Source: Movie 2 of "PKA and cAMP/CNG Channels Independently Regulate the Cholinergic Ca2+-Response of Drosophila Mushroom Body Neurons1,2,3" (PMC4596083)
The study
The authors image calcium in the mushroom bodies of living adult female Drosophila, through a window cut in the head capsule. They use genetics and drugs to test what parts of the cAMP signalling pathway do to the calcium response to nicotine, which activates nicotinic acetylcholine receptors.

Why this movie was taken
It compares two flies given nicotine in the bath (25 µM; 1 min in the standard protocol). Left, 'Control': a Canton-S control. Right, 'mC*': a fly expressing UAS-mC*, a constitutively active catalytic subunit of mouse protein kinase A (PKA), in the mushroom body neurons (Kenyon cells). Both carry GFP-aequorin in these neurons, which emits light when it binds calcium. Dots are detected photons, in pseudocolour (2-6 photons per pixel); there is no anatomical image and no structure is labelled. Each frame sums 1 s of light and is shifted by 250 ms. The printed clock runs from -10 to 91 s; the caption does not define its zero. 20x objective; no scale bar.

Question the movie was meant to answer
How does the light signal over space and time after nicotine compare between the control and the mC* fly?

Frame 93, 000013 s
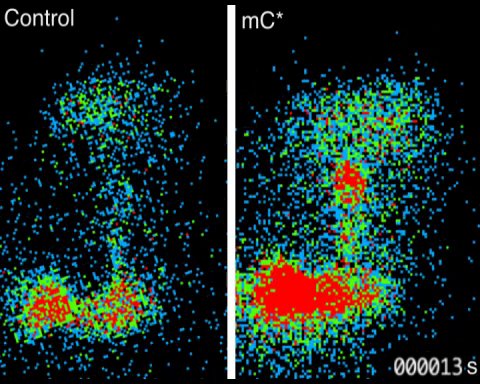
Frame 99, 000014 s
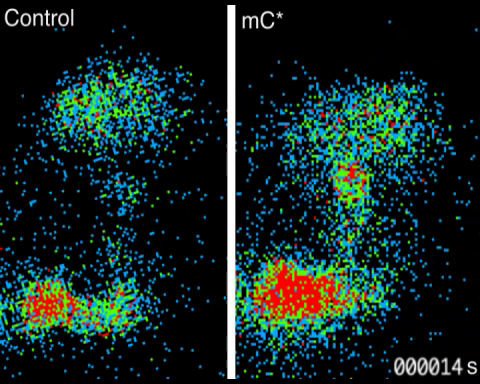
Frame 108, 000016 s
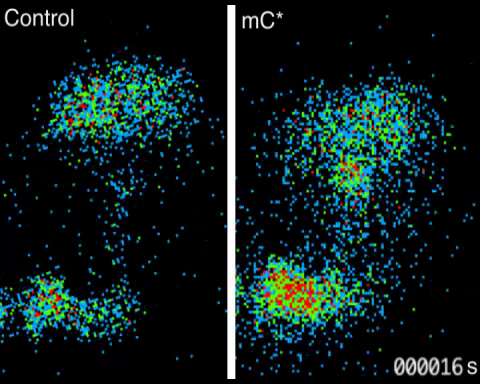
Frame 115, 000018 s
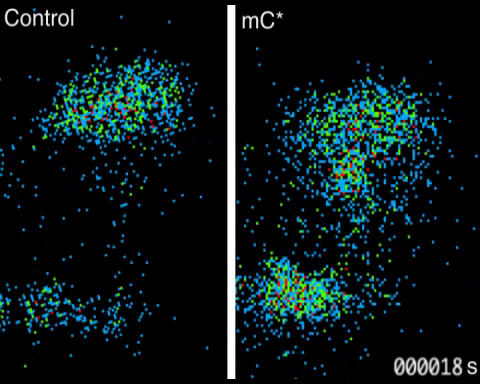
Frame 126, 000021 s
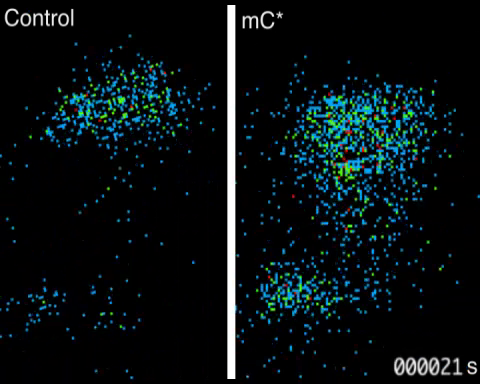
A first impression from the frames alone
Late crescent in the control lights after the first domain has dimmed, while the axons are shutting down. Seen in frames: at 7-10 s the control first domain is a diffuse patch. From about 12-13 s a sharper band appears on its far side, spreads across the full width by 14-16 s, and outlasts the lobes and peduncle, fading by about 30 s. The part nearest the peduncle thins meanwhile. Inference: another compartment is recruited late, possibly cell bodies after calyx, or cells reached late by nicotine. A late onset during continuing drug exposure is not predicted by a single rise-and-desensitise response.

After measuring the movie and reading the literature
Nerve cell bodies light up after their dendrites
After nicotine, a band at the back of one control fly's mushroom body brightens a second time about seven seconds after the first flash and outlasts the other parts, which the source paper already plots and attributes to cell bodies responding after dendrites.

Kenyon cells keep three parts in separate places: dendrites in the calyx, axons running through the peduncle to the lobes, and cell bodies packed behind the calyx. The finding is that in the control fly a band on the far side of the first lit domain brightens late, while dendrites and axons shut down.

What cannot be tested comes first. The movie has no anatomical image, so it cannot name the compartment by itself. All three movies show the same control recording: dot patterns match at a fixed lag and shift, r 0.8 and 0.5-0.6 against 0.26-0.44 at wrong lags. The movies therefore hold one control fly, and repetition rests on the paper's figures.

In that recording (1 of 1) the observation is right. The inner zone peaks once at 9.25 s and loses three quarters by 14 s. The outer zone peaks at 8 s, dips at 11.25 s and rises to more than twice its first peak at 16.5 s, after the lobe's peak at 13.5 s. Dot counts agree: outer 370, 280, 740; inner 637 falling to 122. Lobe and peduncle stay within about 5 pixels; heel light drifts 10 pixels the other way, so a moving brain is an unlikely cause.

Some measurements limit this. The outer zone is lit from the start, so this is a second rise, not a first onset. Its first peak is not later than that of the inner zone, and a middle strip shows both peaks, so the zones overlap. The mC* and IBMX panels have no separate second rise.

The source paper supplies the anatomy. It says the first component is the calyx and the second the cell bodies. Fig. 1E shows both peaks in the mean of 15 controls; Fig. 1G,H separate the zones on a GFP reference in one illustrated preparation, which the authors could do in only a few flies. Even there the cell-body trace has an early peak and the calyx trace a late bump. Figs 2-6 replot the same control double peak. The missing second rise in mC* is described too, as merging with the first decay.

So the reader's guess, cell bodies after calyx, is the published interpretation. Why the cell bodies lag is untested: the authors mention slow perfusion and possible activation of other neurons. The only remainder is a 1 s left-to-right order within the band, from one fly and no longer than the integration window. The nearest other papers opened differ in event or stimulus. Real, but already reported.

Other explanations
1. Movement or refocus of one structure, about 3%. For: the first phase is diffuse, the second sharper; heel light drifts about 10 px. Against: lobe and peduncle hold position, the heel drift is down, not up; the outer zone dips then rises; Fig. 1H separates the zones on a GFP image.
2. Late nicotine access to another set of Kenyon cells rather than the somata layer, about 5%. For: slow perfusion and possible activation of other neurons, both stated by the authors; left-first rise. Against: Fig. 1H puts the late light in the cell-body ROI.
3. Display threshold (2-6 photons per pixel) as the whole cause, about 2%. It can sharpen the band; but Fig. 1E,G plot photons/s and show both peaks.
4. Within the favoured reading, drug access and intrinsic delay (dendritic entry first, later soma entry or store release) cannot be separated. Untested.

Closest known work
PMC4596083 (opened, source): same preparation, two components, timing and assignment; nearest known result. Left over: only a roughly 1 s left-to-right order inside the band, not found in the passages read.
PMC1803028 (passages opened, Martin 2007): same reporter and driver, nicotine 100 µM; rapid rise in calyx and cell bodies together, and a different late rise in the lobes minutes later.
PMC5960692 (passages opened, Lüdke 2018): odour-evoked calcium in Kenyon cell somata outlasts the odour and carries its identity, unlike dendrites; different stimulus and sensor.

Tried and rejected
Movement or focus shift: not supported. Counting noise: rejected. Movies 1 and 3 as independent control repeats: rejected, same recording. Separate second rise in mC* or IBMX panels: looked for, not found. Testing whether the early outer light is only spill from the calyx: inconclusive. Literature searches gave nothing closer than the source.

